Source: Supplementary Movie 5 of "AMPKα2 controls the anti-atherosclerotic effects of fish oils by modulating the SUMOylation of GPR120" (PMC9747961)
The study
The authors ask why fish oils protect against artery disease in some cases but not others. They use mice and cultured vascular smooth muscle cells (VSMCs) with or without the energy sensor AMPKα2, and study GPR120, a cell-surface receptor for omega-3 fatty acids such as DHA, and its possible modification by the small protein SUMO.

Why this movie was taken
It tests a point mutant of the receptor. Primary mouse aortic VSMCs lacking AMPKα2 were transfected with K32R/GPR120-tGFP: GPR120 with lysine 32, a predicted SUMO attachment site, changed to arginine, fused to a green fluorescent protein. Green shows where the tagged receptor is; there is no other marker. The cells were treated with DHA; the dose and the moment of addition relative to the first frame are not stated for this movie. A companion movie (Movie 4) shows the unmutated receptor in the same type of cells. Single panel, live fluorescence imaging; 120 frames, about 30 s apart by the printed clock, for about 1 h. Scale bar 10 µm.

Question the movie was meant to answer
Does the location of the mutant receptor within the cell change during DHA treatment, and if so, where and when?

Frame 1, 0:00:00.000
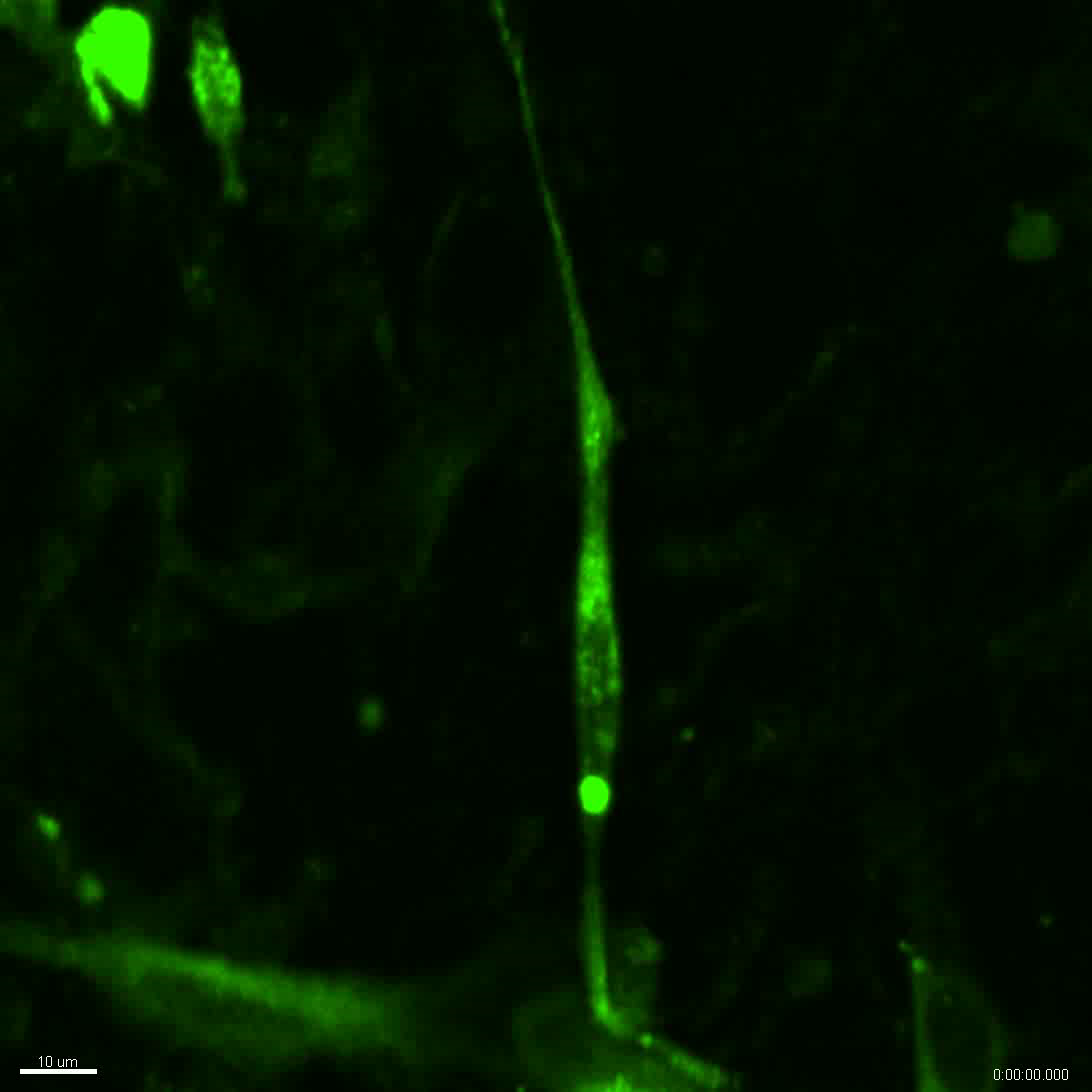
The system is a culture of aortic smooth muscle cells lacking AMPKα2 and carrying GPR120 that cannot be modified at lysine 32. GPR120 is a seven-pass receptor that senses long-chain fatty acids such as DHA. In other cell types, an agonist-bound receptor signals through Gq and β-arrestin, then is often internalized into endosomes and either recycled or degraded. The experiment asks whether DHA relocates the receptor when this predicted SUMO site is lost; the tag reports receptor position, not SUMOylation or signalling.

The central cell is a slender spindle, with a body about 60 µm long and only about 6 µm wide that tapers into long processes. It holds much of its receptor in a granular pattern through the body, probably in secretory and endosomal membranes, with a dimmer, mottled stretch toward the lower end. No continuous membrane rim stands out, although in so thin a cell surface and internal receptor are hard to separate. Where the body narrows into the lower process, a round, saturated accumulation about 4 µm across could be an overexpression aggregate, a large vesicular compartment or a rounded surface bleb. Neighbours range from very bright and compact to barely visible, consistent with uneven transfection. Since DHA timing is unstated, this may not be an untreated baseline.

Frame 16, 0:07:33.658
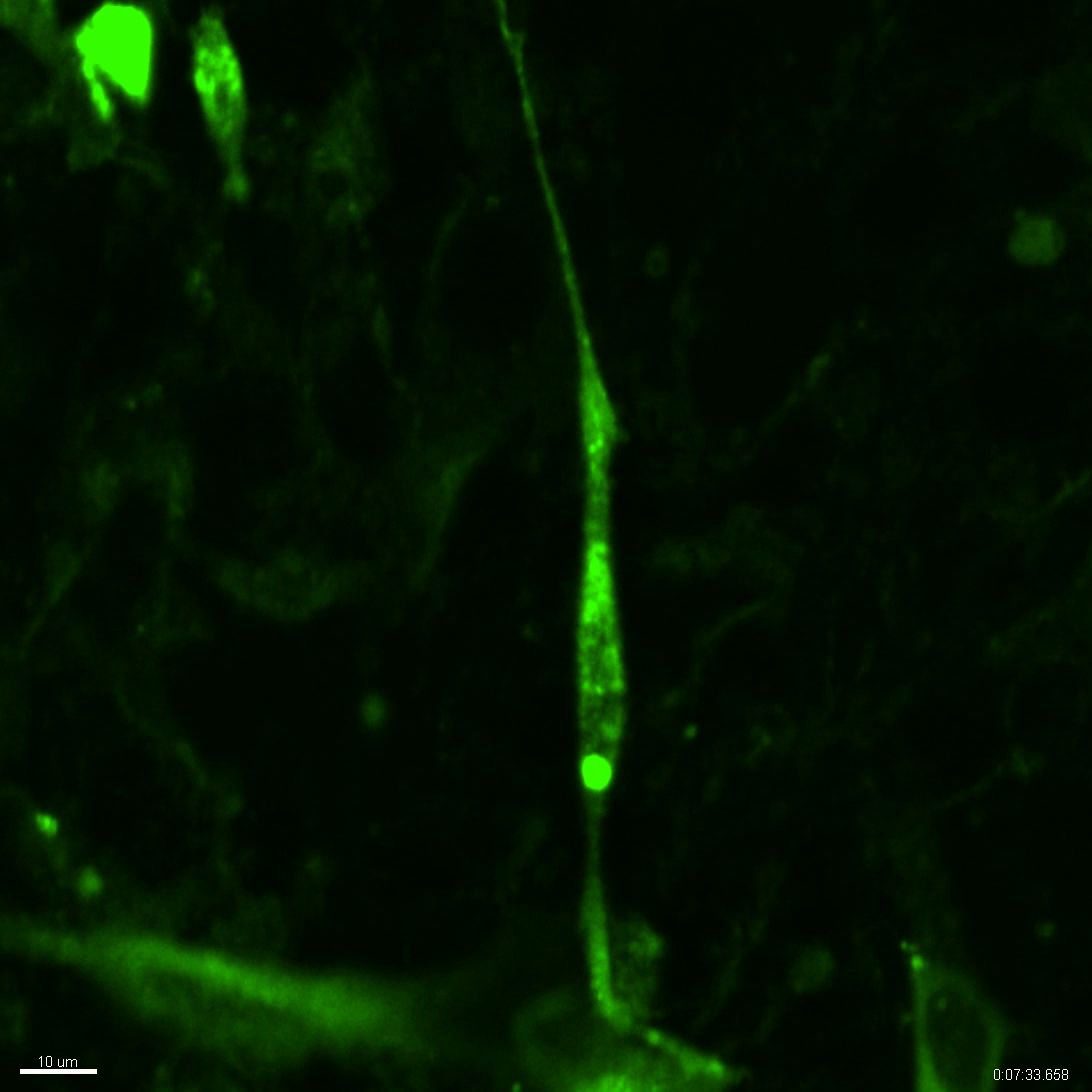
The smooth muscle cell is slowly reshaping around its receptor pool, with no clear redistribution of the K32R mutant. The round receptor-rich accumulation moves about 2.5 µm toward the cell centre, almost all of it between about 1.5 and 6.5 min, and has nearly stopped by the end of this interval. The tapering end of the body shortens with it, while the granular region and the upper shoulder stay nearly in place. Even at its fastest, about 0.5–0.6 µm/min, this is far slower than typical motor-driven vesicle transport, so the accumulation is probably being carried by actomyosin-driven shortening of this end of the body. Slow dragging of a large inclusion is also possible. The process just beyond it stays thin and does not visibly fill, so there is no sign of cytoplasm being pushed outward.

Individual granules rearrange, as mobile endosomal or secretory membranes would, yet the receptor remains mainly granular, with no new surface rim or wholesale clearance. The accumulation's coupling to the narrowing body fits a structure inside or attached to the cell, but does not identify it. Nothing here can be tied specifically to DHA.

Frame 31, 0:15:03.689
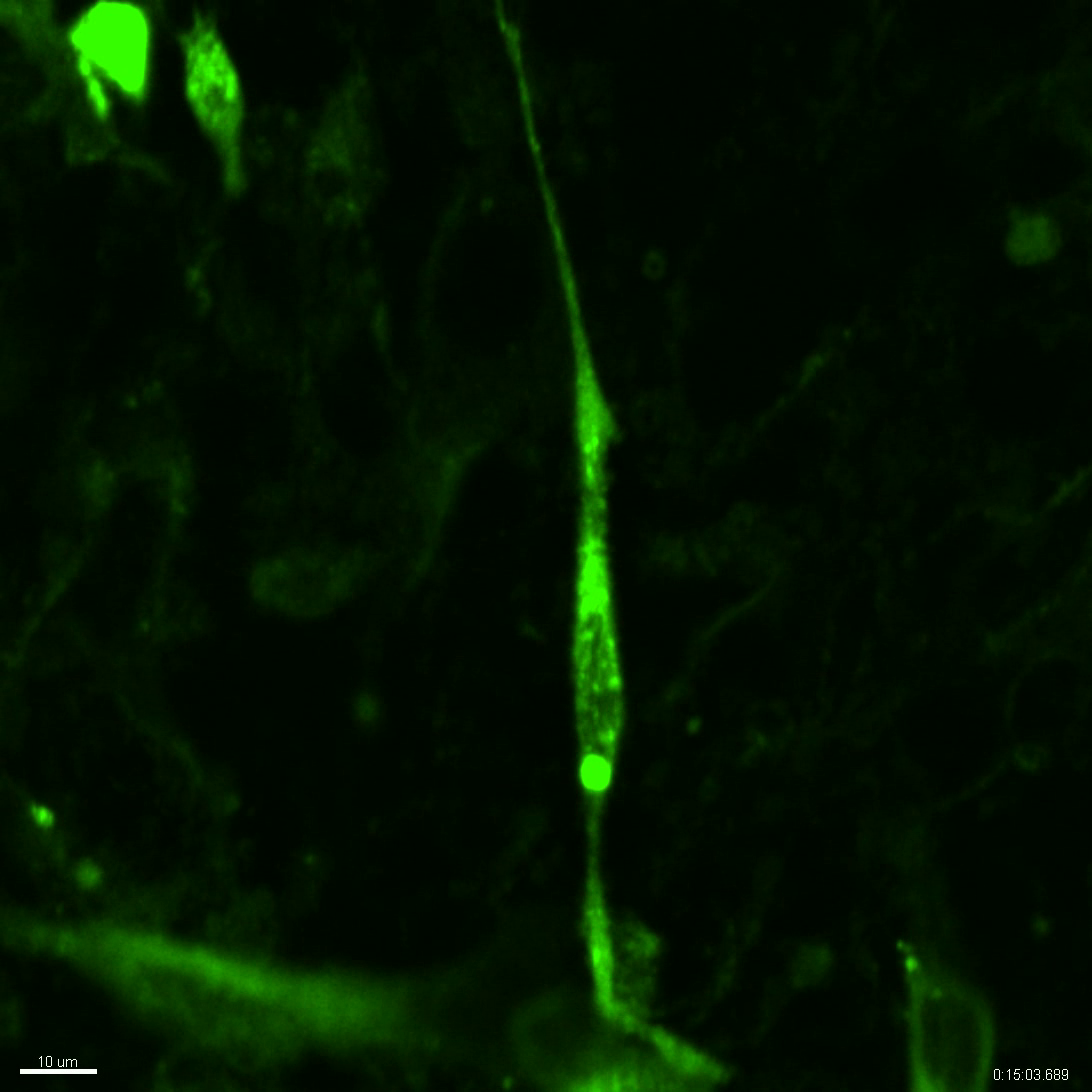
The smooth muscle cell has stopped shortening at its lower end, and the K32R receptor within the body is now resolving into more discrete membrane structures. The round accumulation, which had been creeping inward, holds its place to within about half a micrometre once whole-field jitter is discounted, so the earlier pull has paused.

Above it, the diffuse granular pattern gradually becomes distinct puncta and short streaks along the cell's long axis, clearest in the last two minutes or so. They border darker spaces, while a dense patch persists just above. One possibility is receptor-bearing endosomes or secretory membranes sorting along microtubules around a nucleus, with the dense patch being Golgi or recycling compartment; no organelle marker confirms this. A slight focus change could also sharpen the pattern, since a neighbour's granules look crisper too.

The outer part of the lower process is also brighter and more textured. Receptor remains largely granular, without a clear surface rim, so neither net internalization nor surface delivery is evident.

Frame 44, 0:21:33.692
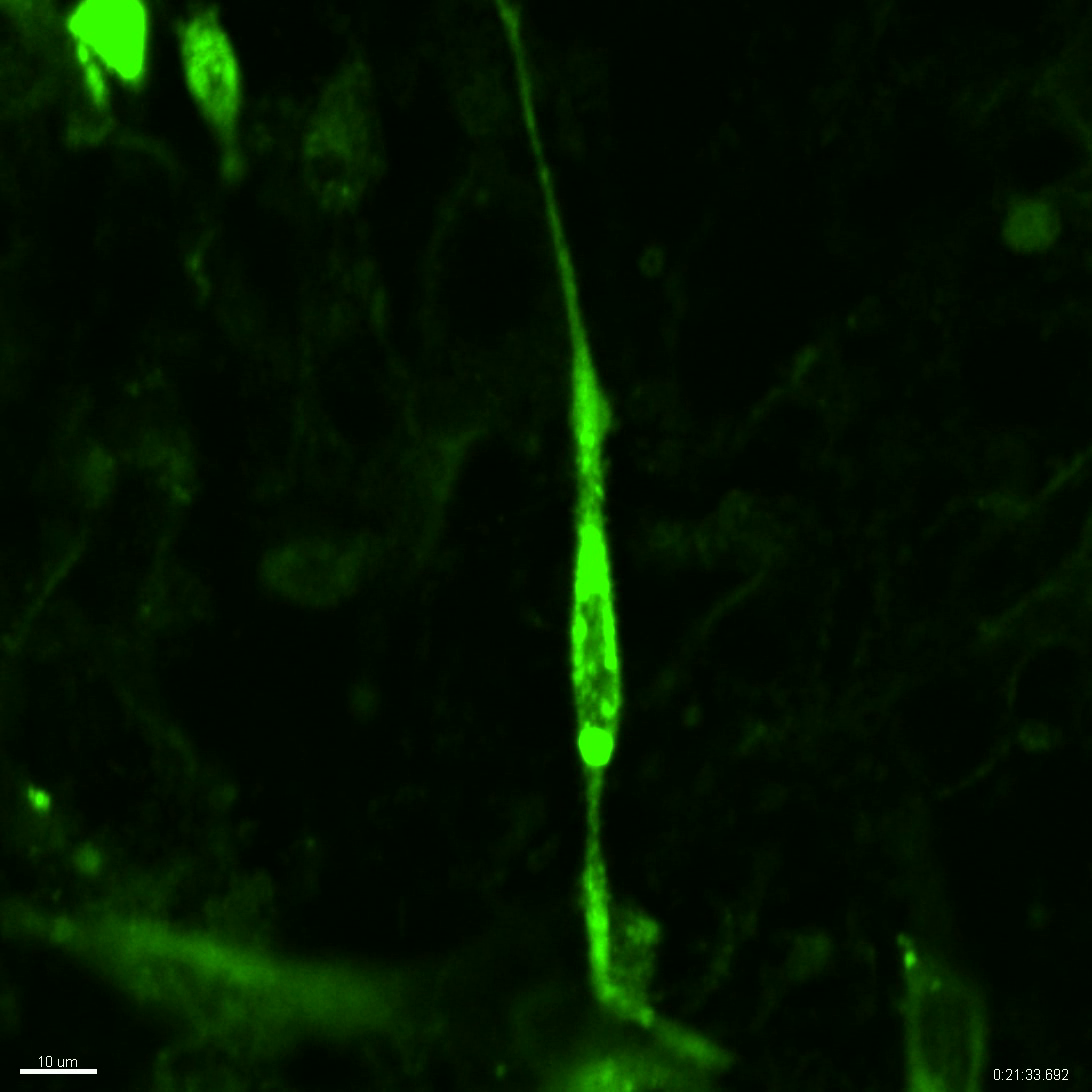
The smooth muscle cell resumes drawing its lower end inward, but the larger change is that K32R receptor signal rises throughout the body, which still has almost the same outline. Relative to fixed neighbours, the round accumulation barely moves at first, then shifts mostly near the end, about 1–2 µm in all, and its top is now closely pressed against the body. The upper shoulder does not follow, so the body is shortening from one end, probably by actomyosin contraction.

Within the body, the dense patch becomes brighter and more solid, and fine puncta give way to coarse clumps, especially along both flanks of the darker central region. The body's summed signal rises by at least a fifth while its outline area changes by only a few per cent, and the neck and lower process brighten too. Packing by shortening is therefore a poor explanation here, and fusion or clustering alone would only rearrange the signal. More receptor-bearing membrane in the imaged plane, because the cell thickens or the focus shifts, or newly matured fluorescent receptor could add to it; most neighbours do not brighten in step. The bright flanks are patchy, not a continuous rim, so they are weak evidence for surface delivery. Without the DHA timing or a surface marker, neither trafficking direction is established.

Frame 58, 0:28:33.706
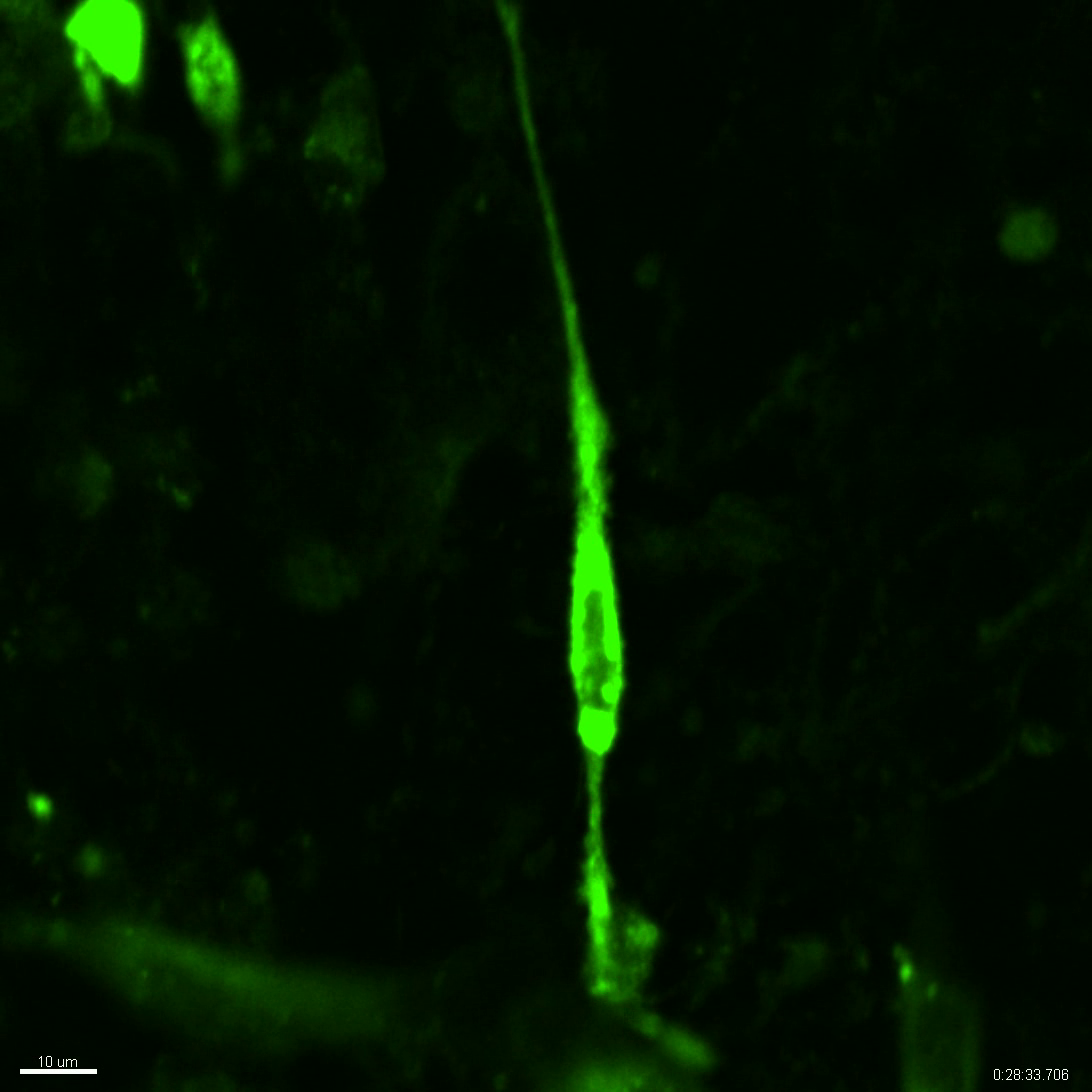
The smooth muscle cell keeps drawing its lower end inward, K32R receptor grows denser around the dark central region, and the faint spread cells around it collapse. Between about 25 and 30 min several neighbours lose their thin processes, and some are left as small rounded profiles. Cells retracting together would suggest a culture-wide cue such as DHA, light stress or medium change, although some focus drift also contributes, since the upper process blurs.

The central region changes from a clump-crossed area to a smooth, elongated oval, which strengthens the nucleus interpretation, with Golgi, endosomal or ER membranes in the cytoplasm beside it. The once patchy flanks are now almost continuous, but they are roughly 1–2 µm thick, more like crowded cytoplasmic membranes than a clear plasma-membrane rim.

Relative to its neighbours, the round accumulation creeps about 2–3 µm inward and becomes blunt-topped where it meets the body, as a deformable structure pressed against the cell would. Granules just above it merge into a larger clump. The body widens slightly and the neck fills in, so its outline area is unchanged. The lower process becomes brighter and ragged-edged, and its receptor-rich stretch slides about 2–3 µm inward with the body, an early sign of retraction. Movement of receptor to or from the surface remains unproven.

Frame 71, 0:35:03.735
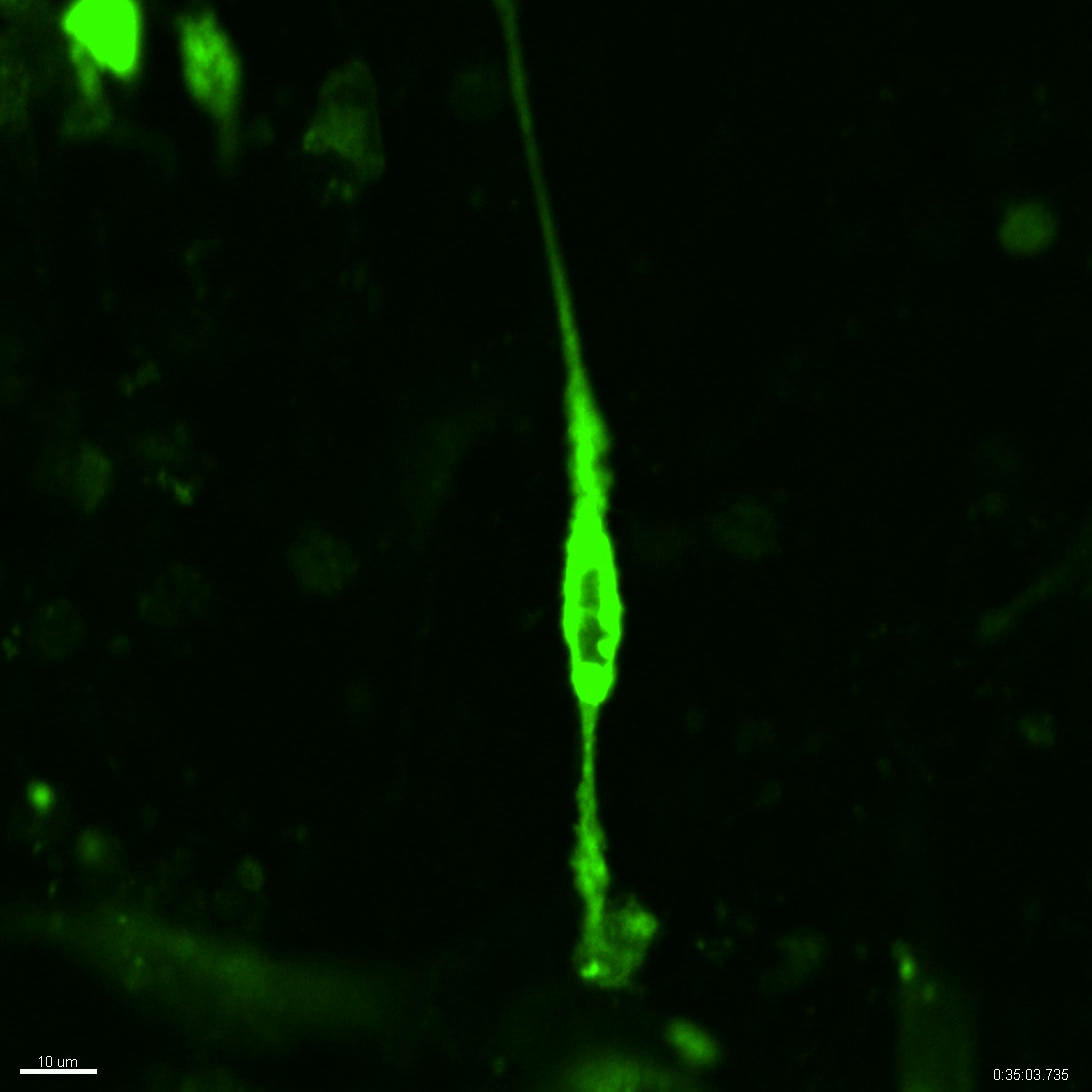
The smooth muscle cell continues to shorten at the lower end of its body, now clearly faster, at about 0.6–0.9 µm/min. Relative to its neighbours, the round K32R-rich accumulation moves about 5 µm inward over 6.5 min and merges visibly with the flanks, so receptor nearly encloses the dark centre. The foot of the lower process moves only about 1 µm, but the receptor-rich, frayed and beaded stretch of the process slides inward by about 3–5 µm, most where it is nearest the body. The cell is therefore withdrawing the contents of this process while its far end stays anchored, so the process lengthens by about 4 µm overall. Beyond the foot, the blurred bridge to the outlying segment thins and parts at about 30–31 min, and the knob on that segment's near end then merges into it. This fits a process breaking and its severed tip rounding up, although focus loss could exaggerate the gap.

Below the oval, the granular area clears into a second, darker pocket, separated by a thin bridge. A single smooth nucleus is now too simple: the pocket could be a vacuole or a lobed part of the nucleus. The body thickens slightly, so receptor is being crowded inside it, with no resolved plasma-membrane rim to show surface delivery.

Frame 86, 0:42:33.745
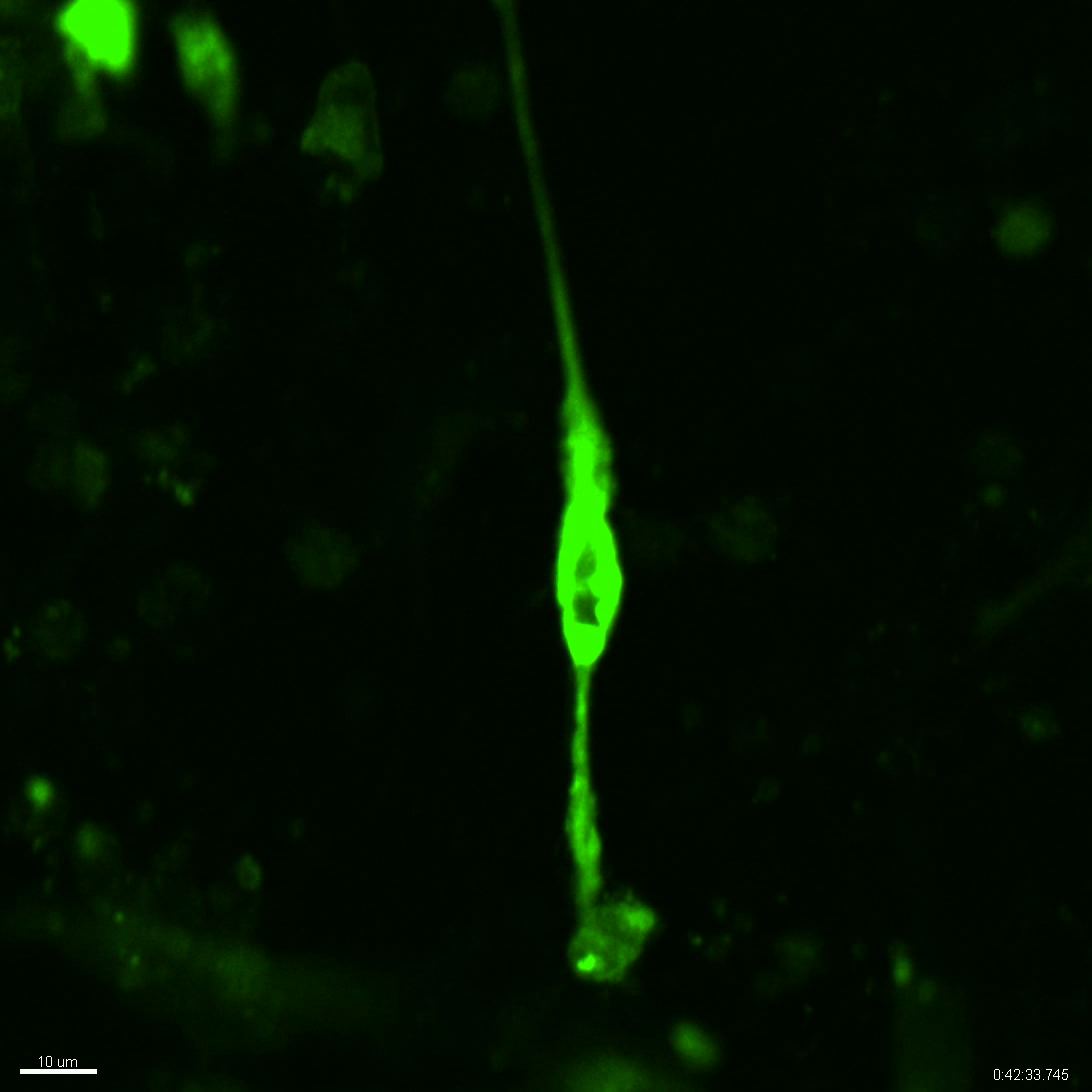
The smooth muscle cell is still contracting toward its centre, and K32R receptor is crowded further around the dark pockets rather than moving to a new destination. Allowing for jitter, the lower end of the body advances about 5 µm at a nearly constant 0.5–0.7 µm/min, as expected of sustained contraction rather than separate pulls. The foot holds. The part of the process nearest the body travels with it and becomes slimmer and beaded, while the part nearest the foot lags, so the stretching is concentrated toward the foot. The foot looks more compact, with a stronger receptor spot.

The body widens to about 9 µm and the upper shoulder becomes fuller and blunter, so displaced cytoplasm is probably accumulating there as the cell starts to round up. Both dark pockets shrink, and the lower one takes on an angular, concave outline. That shape argues against a taut vacuole and fits a nucleus indented by surrounding membranes, though thicker cytoplasm or saturated signal could also mask its edges. Receptor packing follows cell shape; neither internalization nor surface delivery is resolved.

